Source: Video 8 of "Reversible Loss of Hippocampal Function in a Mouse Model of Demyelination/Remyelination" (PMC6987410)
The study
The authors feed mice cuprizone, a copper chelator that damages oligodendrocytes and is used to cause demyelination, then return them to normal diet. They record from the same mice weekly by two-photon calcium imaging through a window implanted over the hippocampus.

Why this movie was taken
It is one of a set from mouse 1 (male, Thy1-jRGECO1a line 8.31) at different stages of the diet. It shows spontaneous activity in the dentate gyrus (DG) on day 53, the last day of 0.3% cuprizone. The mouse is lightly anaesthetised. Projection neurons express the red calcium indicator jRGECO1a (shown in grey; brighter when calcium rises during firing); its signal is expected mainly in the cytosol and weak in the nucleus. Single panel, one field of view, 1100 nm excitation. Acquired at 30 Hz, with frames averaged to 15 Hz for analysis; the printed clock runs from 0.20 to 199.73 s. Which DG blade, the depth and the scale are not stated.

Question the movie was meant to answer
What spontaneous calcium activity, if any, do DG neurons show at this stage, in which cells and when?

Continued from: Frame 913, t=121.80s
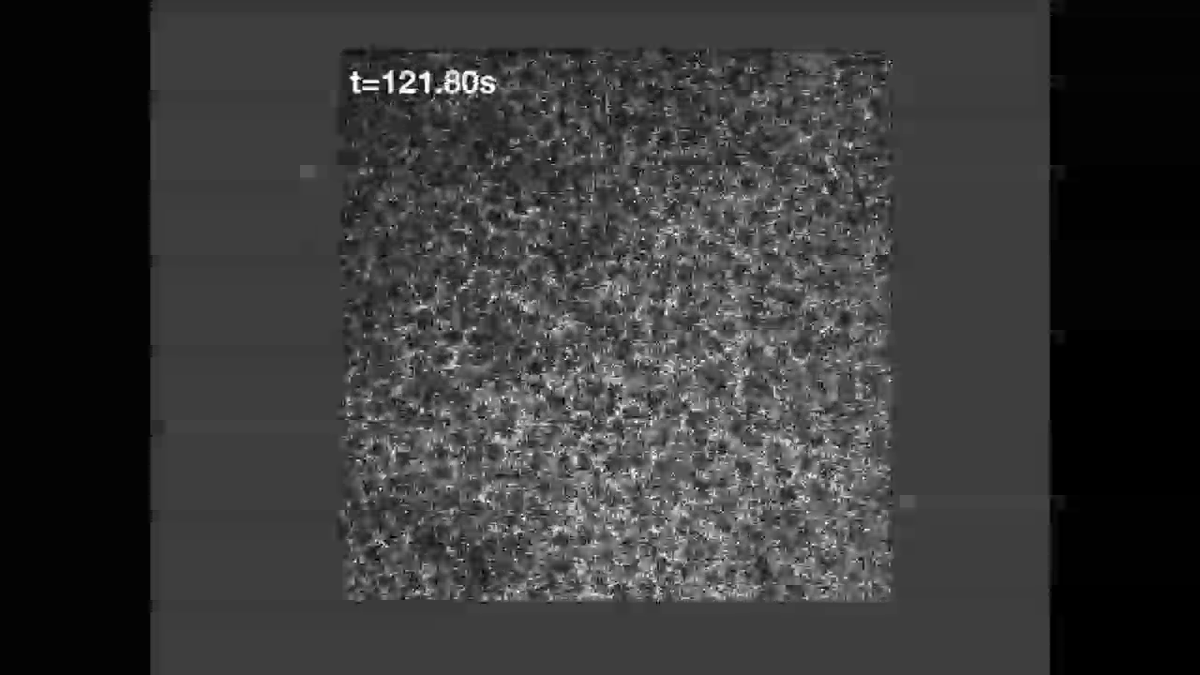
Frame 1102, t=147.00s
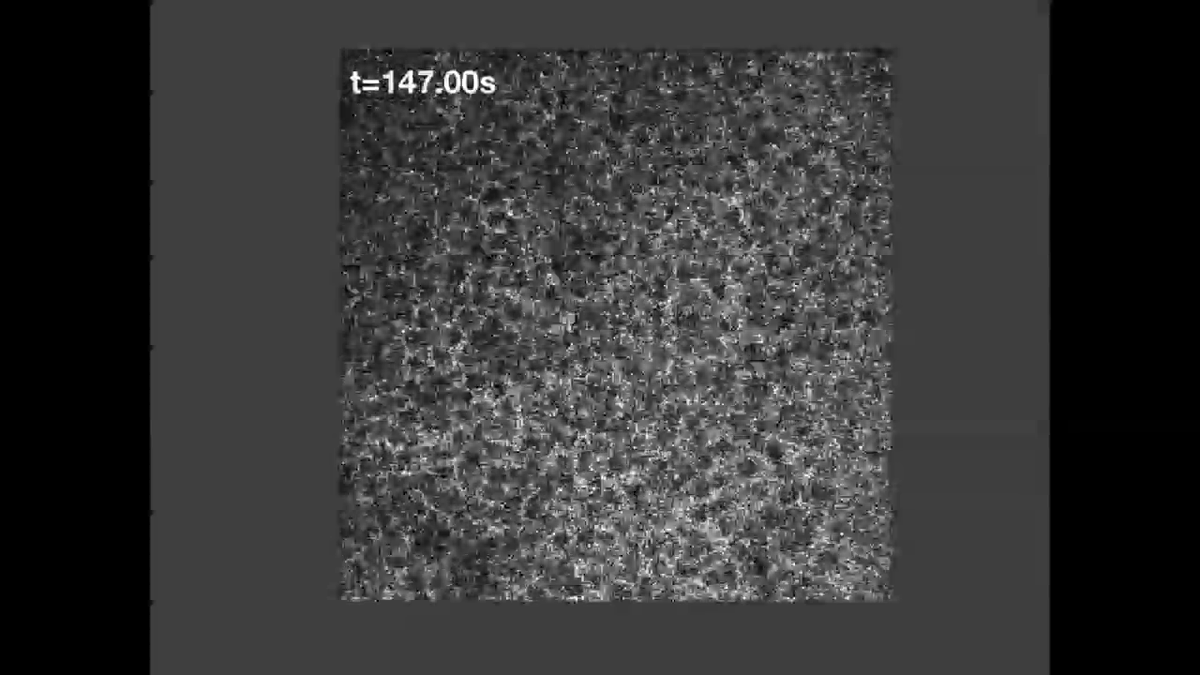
One dentate neuron, the repeat firer near the dark gap in the lower part of the layer, accounts for the clear activity in this interval. It gives a short rise at 123.0 to 123.4 s, about 60% above rest, then its strongest event here from 128.6 to 131.0 s, up to 75% above rest, and a smaller one at 137.4 to 137.8 s. The main signal forms an almost closed ring around a dimmer centre, the match expected of jRGECO1a in cytosol around a nucleus, and it fills the same outline as the events at 60, 68 and 105 s. It is therefore the same neuron bursting intermittently.

The event at 129 to 131 s lasts over two seconds, far longer than the indicator needs to fade after one burst, so the cell probably kept spiking; the two others may be single short bursts. After 138 s the layer is quiet to 147.0 s, apart from changes too small to separate from noise.

The cells touching it stay dim. Its bursts therefore do not visibly recruit the layer, as expected where granule cells rarely excite one another directly and inhibition is strong.

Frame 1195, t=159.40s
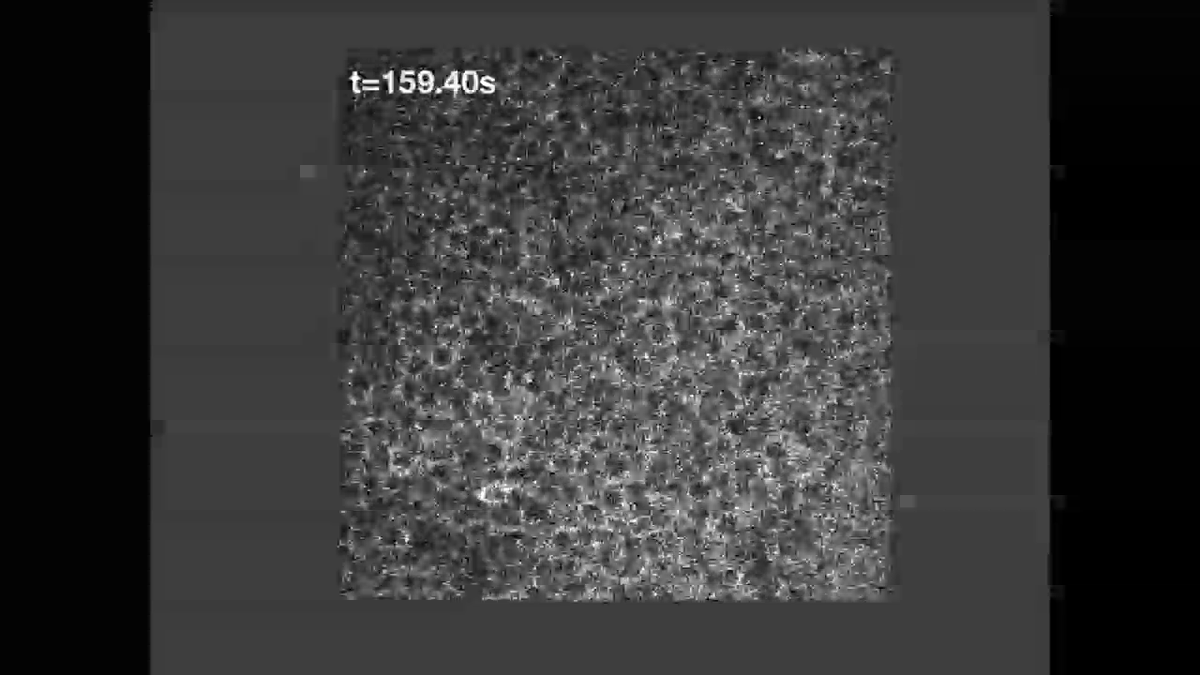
The repeat-firing dentate neuron near the dark gap is brightening strongly as this interval ends, after a weaker rise at its start. It is about 40% above rest for less than a second at 148.6 to 149.0 s, then mostly within the flicker until 158.6 s. From 159.0 s it climbs, and at 159.4 s it forms a bright crescent against a darker centre, as expected of jRGECO1a in cytosol beside a nucleus. Calcium probably entered through channels opened by a burst of spikes; its clearance is not yet seen.

A second soma, about five cell spacings away toward the dim edge, may brighten by about a third at 159.0 and 159.4 s. It is only a little above noise, but it also rose weakly at 39.4 s, when the repeat firer was active, so a shared drive is possible and unproven.

The rest of the layer stays near resting calcium, so activity remains sparse, with no sign of population recruitment.

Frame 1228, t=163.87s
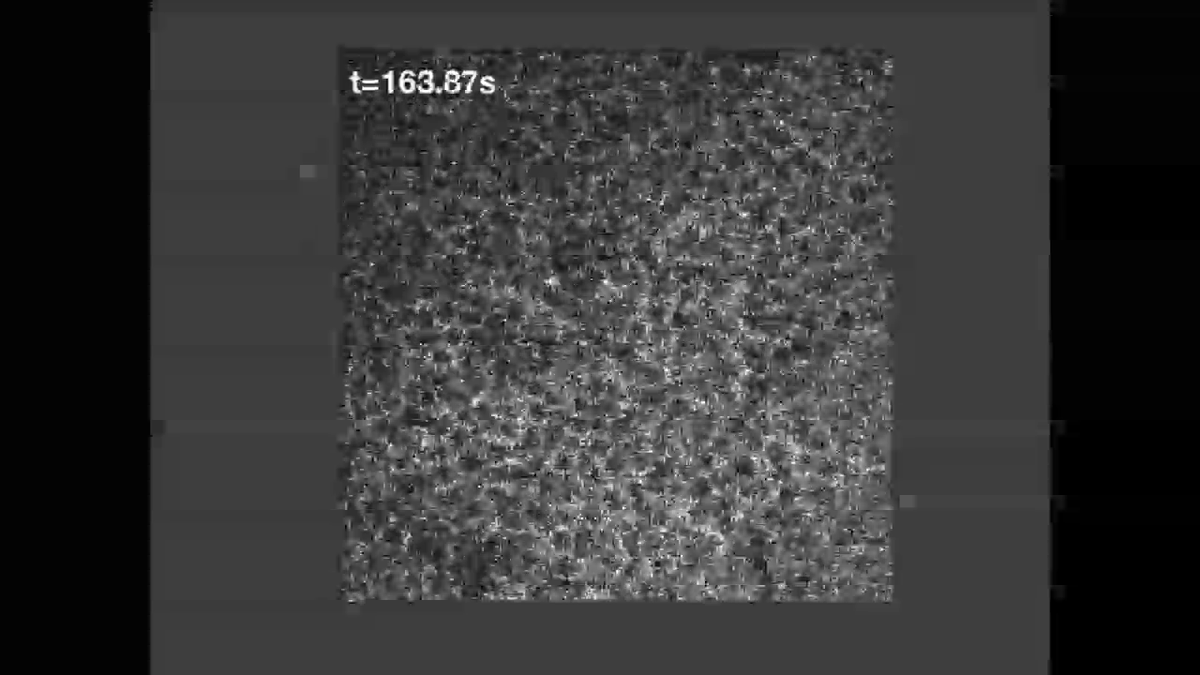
The neuron that began to brighten at 159 s fires strongly, keeps its calcium high for about two seconds and then recovers gradually. Its crescent becomes a closed ring, peaking at about twice its resting signal at 159.8 s. It slips to roughly three quarters above rest by 161.4 s, to about 40% at 162.2 s and to the flicker by 163.4 s. The steady ring with a dim centre is what jRGECO1a in cytosol around a nucleus should give.

The timing is informative. The signal is highest at the start and declines slowly, then falls by about half every 0.6 to 0.8 s. In cortex of this mouse line the indicator falls by half in about 135 ms [PMC6181368], so one brief burst would have faded sooner. More likely the cell began with a strong burst and kept spiking at a falling rate. Slower clearance after a large calcium load could add to the tail.

The layer as a whole is about 3 to 4% brighter near 160 s and dims alongside, which could be out-of-focus neuropil receiving the same drive or a change in recorded brightness. The adjoining somata never brighten, and the possible partner is at rest by 159.8 s. Even seconds of activity in one cell did not visibly recruit its neighbours, consistent with strong inhibition and little direct granule-cell excitation.

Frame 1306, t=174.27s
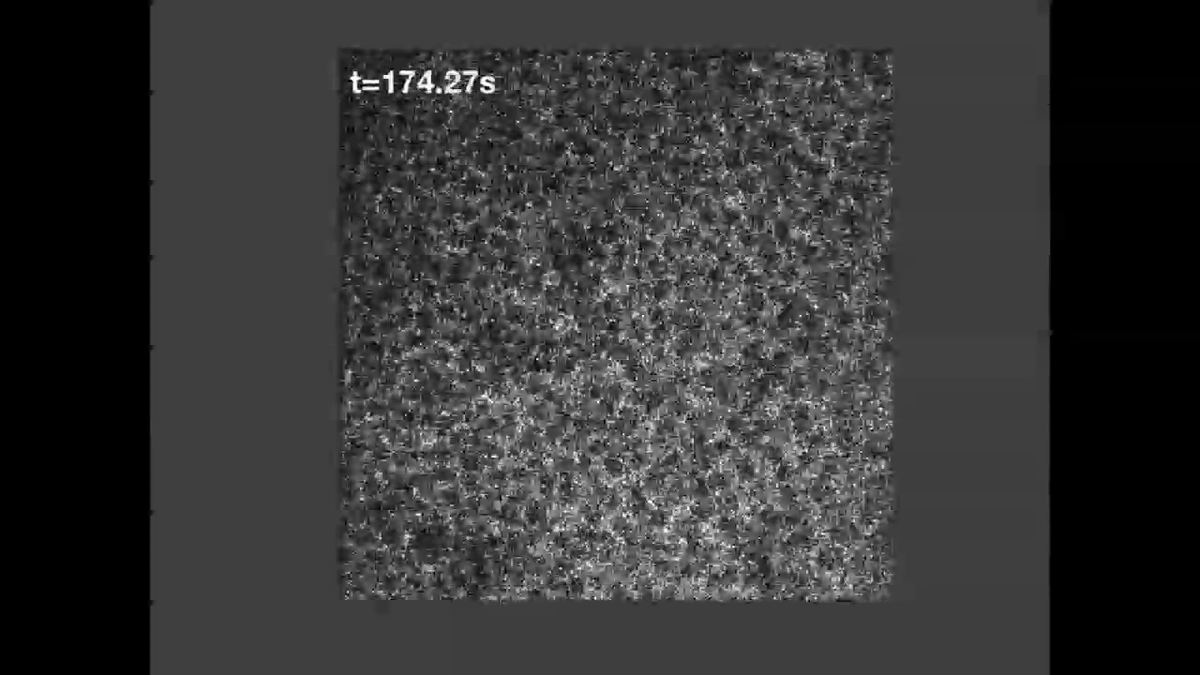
The repeat-firing dentate neuron near the dark gap fires again, about six seconds after its last event faded. It is at rest until 168.6 s, rises at 169.0 s with a faint partial rim, climbs slowly to about 60% above rest at 170.6 s, and is lost in the flicker by 172.2 s. The bright arc around a dim centre fits jRGECO1a in cytosol beside a nucleus. A single burst would peak at once and fade, so this slow climb over 1.6 s suggests that spiking continued or built up, and that calcium was cleared once it stopped.

It fills the same outline as the event at 159 to 162 s, so it is the same neuron. Its repeated bursts suggest that this cell is more excitable or better driven than the rest.

The whole layer dims by about 4% from 170 to 172 s and stays lower. The change is even, with the texture of the layer unchanged, so a small shift in light or focus is as likely as a fall in resting calcium. Other somata stay near rest through 174.3 s, so activity remains sparse, without visible recruitment.

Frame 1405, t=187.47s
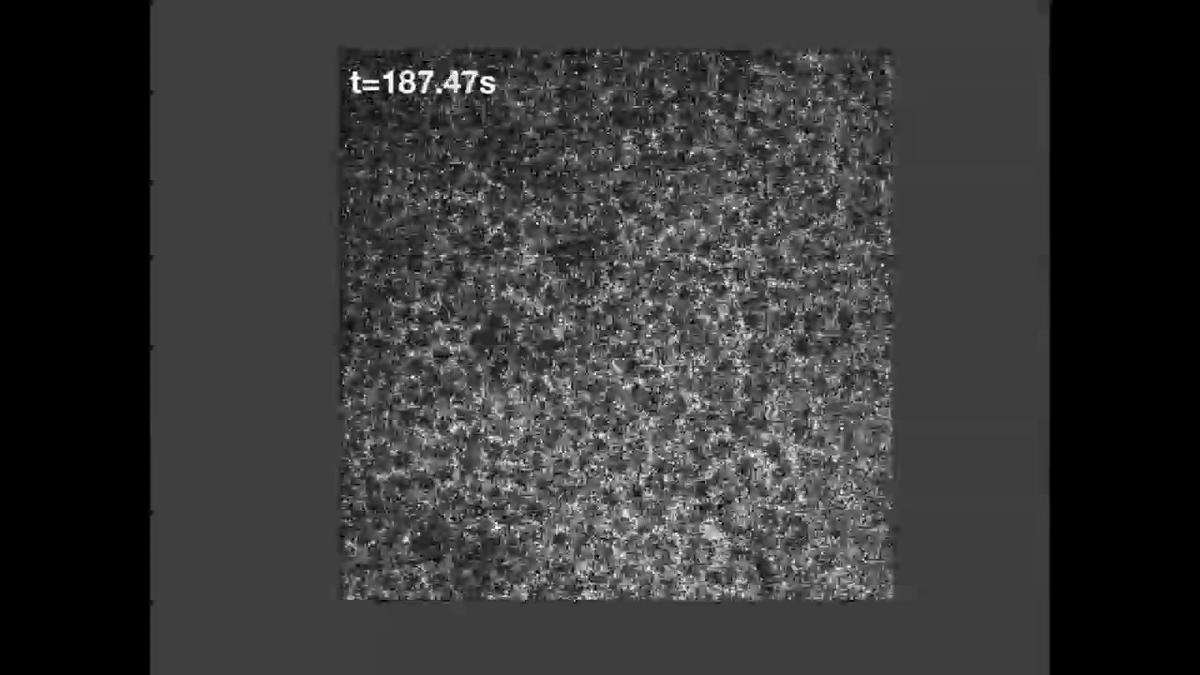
The repeat-firing dentate neuron near the dark gap fires once more and then falls quiet for the rest of the interval. Its calcium rises sharply from 176.6 to 177.0 s, to about 70% above rest, and the cytosol forms a closed ring around a dimmer nucleus. The signal drops by nearly half by 177.8 s, holds there for a second and is near rest by 179.8 s. The sharp rise fits a burst of spikes, and the shoulder suggests weaker spiking afterwards or slow clearance of what remained.

This comes about seven seconds after the same cell's rise at 169 to 171 s, so it was firing at intervals of several seconds through this period. From 180 to 187.5 s no soma holds a bright rim above the flicker, so its drive or excitability is intermittent, not steady.

At 187.5 s a small, compact patch stands out in the brighter part of the layer. It is smaller than the responding somata, shows no clear ring and is seen once, so it does not count as firing. Neighbours of the active cell stay near rest throughout.

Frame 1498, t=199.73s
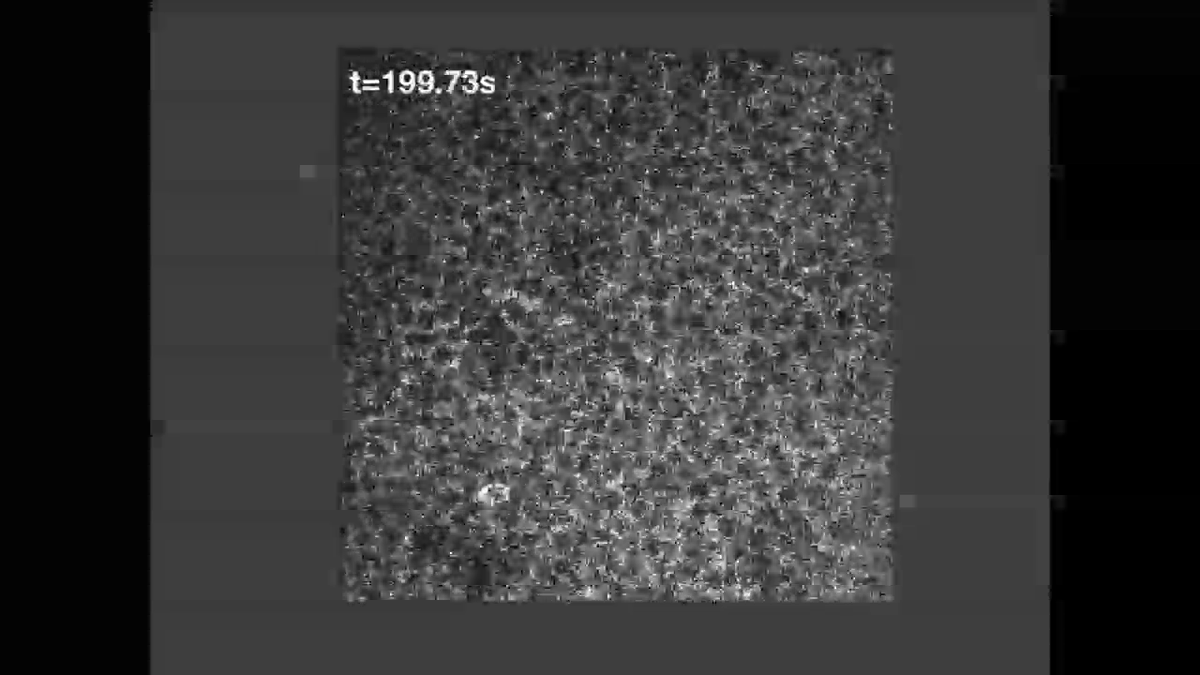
The repeat-firing dentate neuron near the dark gap fires twice, ending the quiet spell. Its soma begins to rise at 188.2 s, climbs to nearly 90% above rest at 190.6 s as an almost closed ring, stays high to 191.8 s and is lost by 193.4 s. A rise sustained for over three seconds means calcium kept entering, so spiking was probably prolonged or came in several bursts. After about five seconds at rest, the ring returns in the same place at 198.6 s and is still about 70% above rest when the recording ends, so its clearance is not seen.

The compact patch at 187.5 s does not persist as a distinct soma, so it was probably noise. Neighbours again stay near rest.

Over 200 s this one neuron rises about twenty times, with two others firing repeatedly and a few more briefly, out of more than 300 somata in view. The detected activity is thus sparse and intermittent, with some overlap between cells and no visible population discharge. Uneven input or excitability could explain this; a cuprizone effect needs comparison stages.

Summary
Dentate granule cells receive entorhinal input and are held quiet by strong local inhibition. When a cell bursts, calcium enters through voltage-gated channels, jRGECO1a brightens in the cytosol around the dimmer nucleus, and the signal fades as calcium is cleared. The packed nuclei of the granule-cell layer hold still throughout, with over 300 somata in view.

No neuron rises above noise until about 24 s. One neuron near a dark gap in the lower part of the layer then fires about twenty times, first weakly at 25 s. Its main events are at 39–42, 60, 67–71, 73–74, 105–107, 115–117, 129–131, 159–162, 177, 188–192 and 199 s. A second, about five cell spacings away, fires at 52, 68–71, 74, 92 and 115 s, and a third, far across the layer, at 85–87, 91 and 117 s. Another fires at about 25–27 and 33–39 s, and one more at 40–42 s. Adjoining somata stay near rest, and there is no visible population discharge, although the whole layer brightens by 3–4% near 25, 116 and 160 s.

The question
Dentate neurons do show spontaneous calcium activity on day 53, but in about five clear cells: one fires throughout from 25 s, two repeatedly, and two only before 45 s. The best evidence is the ring that returns in the same outline at 41, 60, 68, 130, 160, 177, 190 and 199 s; the second cell's peaks at 52, 74 and 92 s; and the third's at 85, 91 and 117 s. Moments such as 11, 31, 121 and 184 s show the quiet state. In the same mouse's pre-diet dentate movie, the same detection finds roughly 70 of about 240 somata active, against 4 of about 320 here. That fits depressed activity at this stage, but one mouse, different fields and uncontrolled anaesthetic depth cannot prove that cuprizone is the cause. Noise and compression hide single spikes, most of all in the first 30 s.

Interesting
First, one soma fires every several seconds while its neighbours stay quiet. It could be better driven, less inhibited, or a different type, such as a young granule cell. Strong skew is normal here: in exploring rats, 163 of 190 recordings in the granule-cell layer were silent [PMC5077296]. I am confident of the repetition, but not of the cause. Following the cell across weeks, then staining for Prox1, calbindin and doublecortin, would help.

Second, its rises often last two to four seconds, whereas the indicator's half-decay in cortex of this line is about 135 ms [PMC6181368]. This suggests sustained or repeated spiking rather than single bursts; moderate confidence, because clearance in granule cells may be slower. Full-rate traces with cell-attached recording would test it.

Third, the second neuron's activity overlaps with the first's more than chance shifts in time would give, and the small layer-wide brightening also tends to follow the first cell's events. A common entorhinal drive that few cells convert into spikes could explain both; low to moderate confidence, because recorded brightness may also vary. Uncompressed data with local field recording, compared with awake mice, could separate these.

